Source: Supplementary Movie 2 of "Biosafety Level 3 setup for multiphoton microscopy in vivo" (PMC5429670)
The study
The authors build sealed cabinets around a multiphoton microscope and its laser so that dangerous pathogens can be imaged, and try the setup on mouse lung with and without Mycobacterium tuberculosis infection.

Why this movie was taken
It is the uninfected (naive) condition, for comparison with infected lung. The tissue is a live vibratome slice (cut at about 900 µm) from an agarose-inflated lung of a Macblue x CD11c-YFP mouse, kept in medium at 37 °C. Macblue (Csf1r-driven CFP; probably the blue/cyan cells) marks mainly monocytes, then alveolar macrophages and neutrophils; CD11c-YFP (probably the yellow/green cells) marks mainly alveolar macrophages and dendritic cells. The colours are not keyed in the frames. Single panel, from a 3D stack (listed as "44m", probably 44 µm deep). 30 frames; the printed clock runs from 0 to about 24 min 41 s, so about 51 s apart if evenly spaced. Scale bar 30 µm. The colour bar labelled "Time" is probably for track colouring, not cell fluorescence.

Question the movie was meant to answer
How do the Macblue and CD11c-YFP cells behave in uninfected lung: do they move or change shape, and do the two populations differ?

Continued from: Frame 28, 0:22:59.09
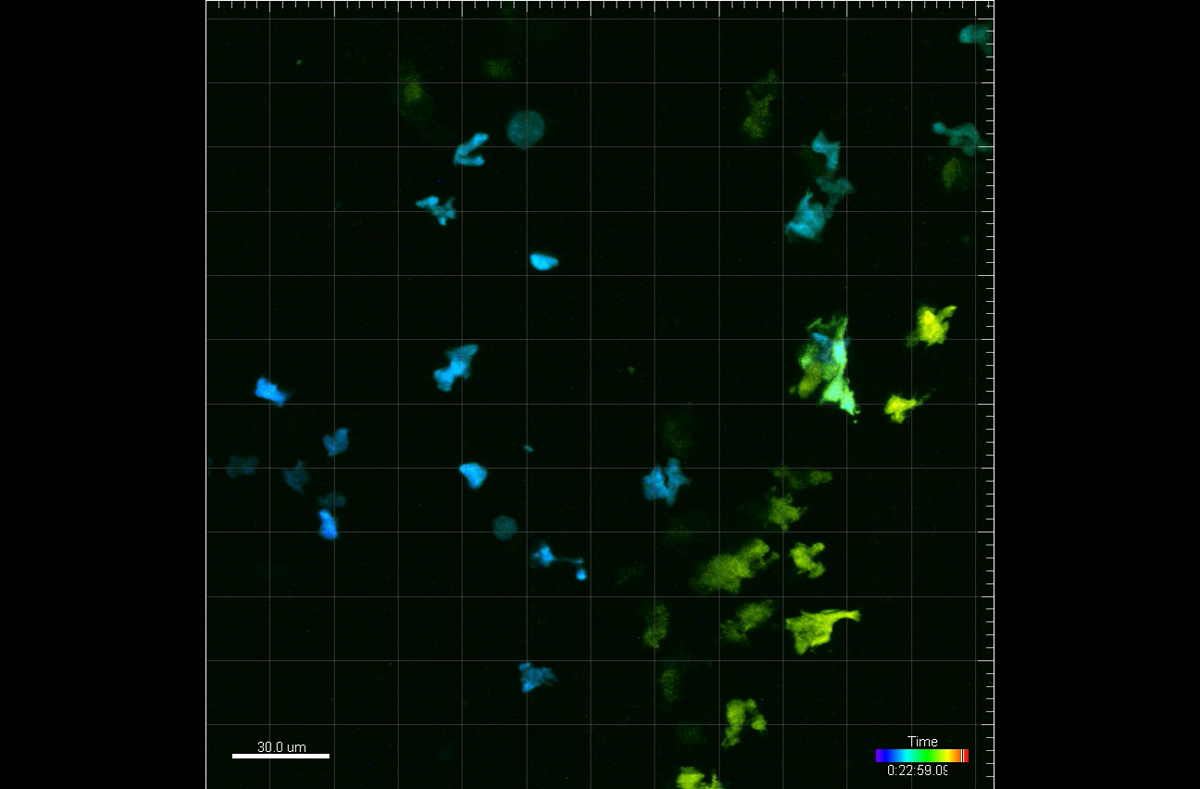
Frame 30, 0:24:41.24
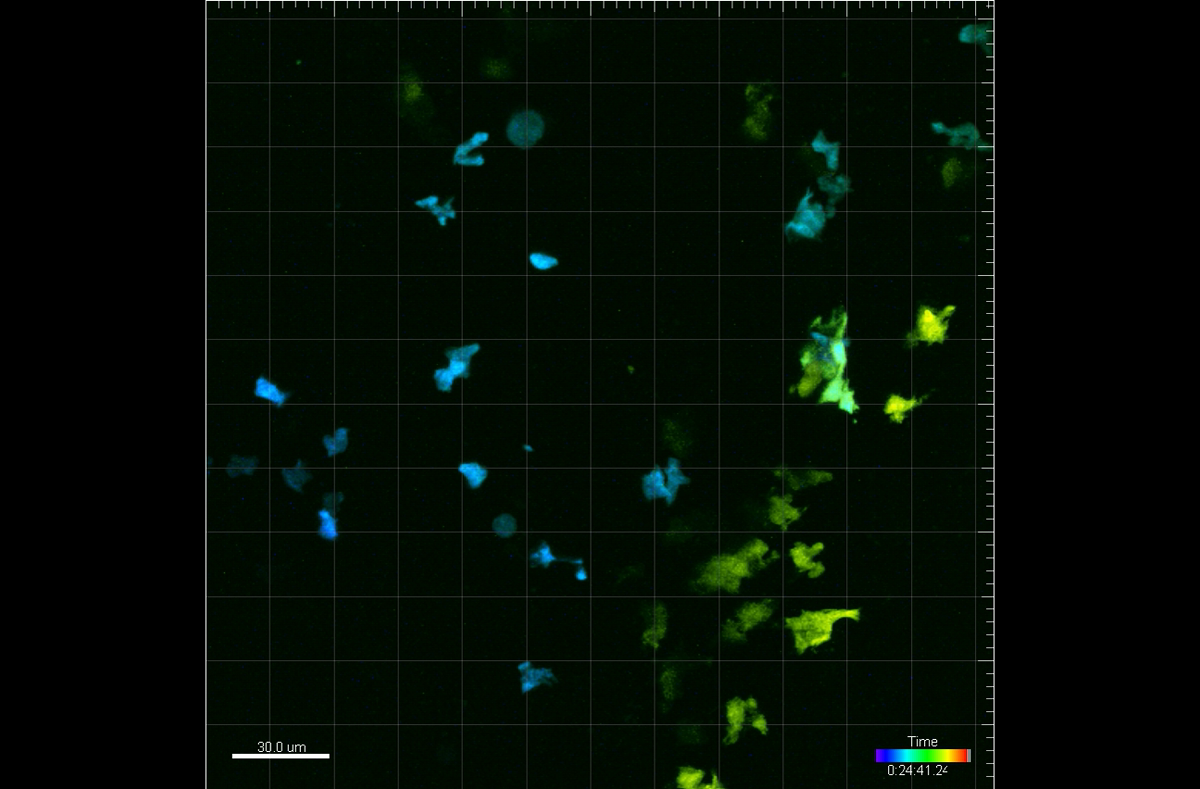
The double-labelled cluster pushes its upper CD11c-YFP-positive margin out again, reversing the recent withdrawal. It rises by about 2 µm over both 51 s steps into a narrow upright projection with a thin side loop, while the middle and lower foot stay in place. Probably actin assembly has regained the lead over contraction at that end, or one of two apposed cells is extending.

Nearer the top of the tissue, the dim CD11c-YFP cell loses its upper spike and becomes notched, by retraction or a slight shift in depth, and the lobed CD11c-YFP cell near the bottom draws its foot back by about 1 µm. In the left-hand group, the dim Macblue strip shortens and fades again, and the arched cell near the right edge tapers its knobbed arm. The outer star-shaped cell remains absent apart from faint specks, so its loss looks lasting, while the more central one keeps its arm.

Over 25 minutes, then, both populations in this naive slice stay mostly sessile: reshaping involves some Macblue cells, the cluster and at least three CD11c-YFP cells, without clear migration. One untracked field cannot establish a difference between them.

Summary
In this uninfected slice, resident myeloid cells mostly stay anchored and remodel their edges, probably by cycles of actin protrusion and contraction. The whole tissue drifts only about 2 µm. A dim, probably Macblue-positive cell in the left-hand group faded and returned by 6:49, then repeatedly spread and shrank. The double-labelled cluster raised and lowered its upper CD11c-YFP-positive end by 2–4 µm several times, at irregular intervals of minutes, while its lower foot widened until about 12:46 and then withdrew by about 6 µm. The arched Macblue cell became two-lobed, then extended a knobbed arm.

Two star-shaped Macblue cells had different fates. The more central one pushed out an arm (net about 3–4 µm, mostly by 12:46) and is still present at 24:41. The outer one barely changed until 12:46, then grew a 5 µm arm by 17:53 while dimming, lost most of its remaining CFP by 18:44 and did not return. CFP also weakened gradually in many other Macblue cells, by very different amounts.

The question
The movie answers partly. Both populations are largely sessile over 25 minutes: after allowing for drift, nearly every cell body ends within about 1 µm of where it began. Larger shifts, 1–3 µm in the central star, the arched cell and one dim CD11c-YFP cell, accompany changes of shape. Lung slices can support dendritic cell movement in CD11c-EYFP mice (PMC3458805), so the preparation alone need not explain the stillness. Shape change is real but limited to some cells of both populations. Among Macblue cells it is clearest in the active left-hand cell, the arched cell and the two stars. Among CD11c-YFP cells, one shortened and regrew a process (16:10–19:35), a dim one withdrew and re-extended an arm (6:49–24:41), and one near the bottom pushed out a foot by about 4–5 µm (9:22–19:35) and then drew it partly back. The movie therefore gives no clear sign that Macblue cells remodel more, and one untracked field, uneven fading and uncertain identity in the cluster leave a population difference unproven.

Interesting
1. The outer star-shaped Macblue cell extended an arm for several minutes while dimming, then lost its signal within about 100 s with its outline kept; faint specks remained near its former corners. Membrane rupture with CFP leakage is plausible (moderate confidence), but exit in depth is possible. A membrane-impermeant death dye and the full z-stack would distinguish them.

2. CFP loss is strikingly uneven. A smooth, round Macblue cell near the centre-left falls to about 20% of its starting signal and a faint round cell at the bottom nearly disappears, while nearby cells keep 70–100%; most CD11c-YFP cells keep at least 85%. Bleaching that depends on depth or on the cell, slow leakage from damaged cells, or movement in depth could contribute (low confidence). Varying laser dose, adding a viability dye and measuring summed stack intensity would test this.

3. Small pieces lie apart from two cells. Below the centre-left round cell, a Macblue cell keeps a thin tether whose end sits beside a round knob, about 3.5 µm wide, and the knob moves about 1.6 µm away from the cell body by 19:35. The cluster's retracting foot leaves a speck about 1.4 µm wide by 19:35. Stuck attachments or cell fragments are possible (low to moderate confidence). Migrasomes on retraction fibres reach this size, but usually take hours to form (PMC11473597). Membrane and tetraspanin labels, longer imaging and myosin inhibition would help.

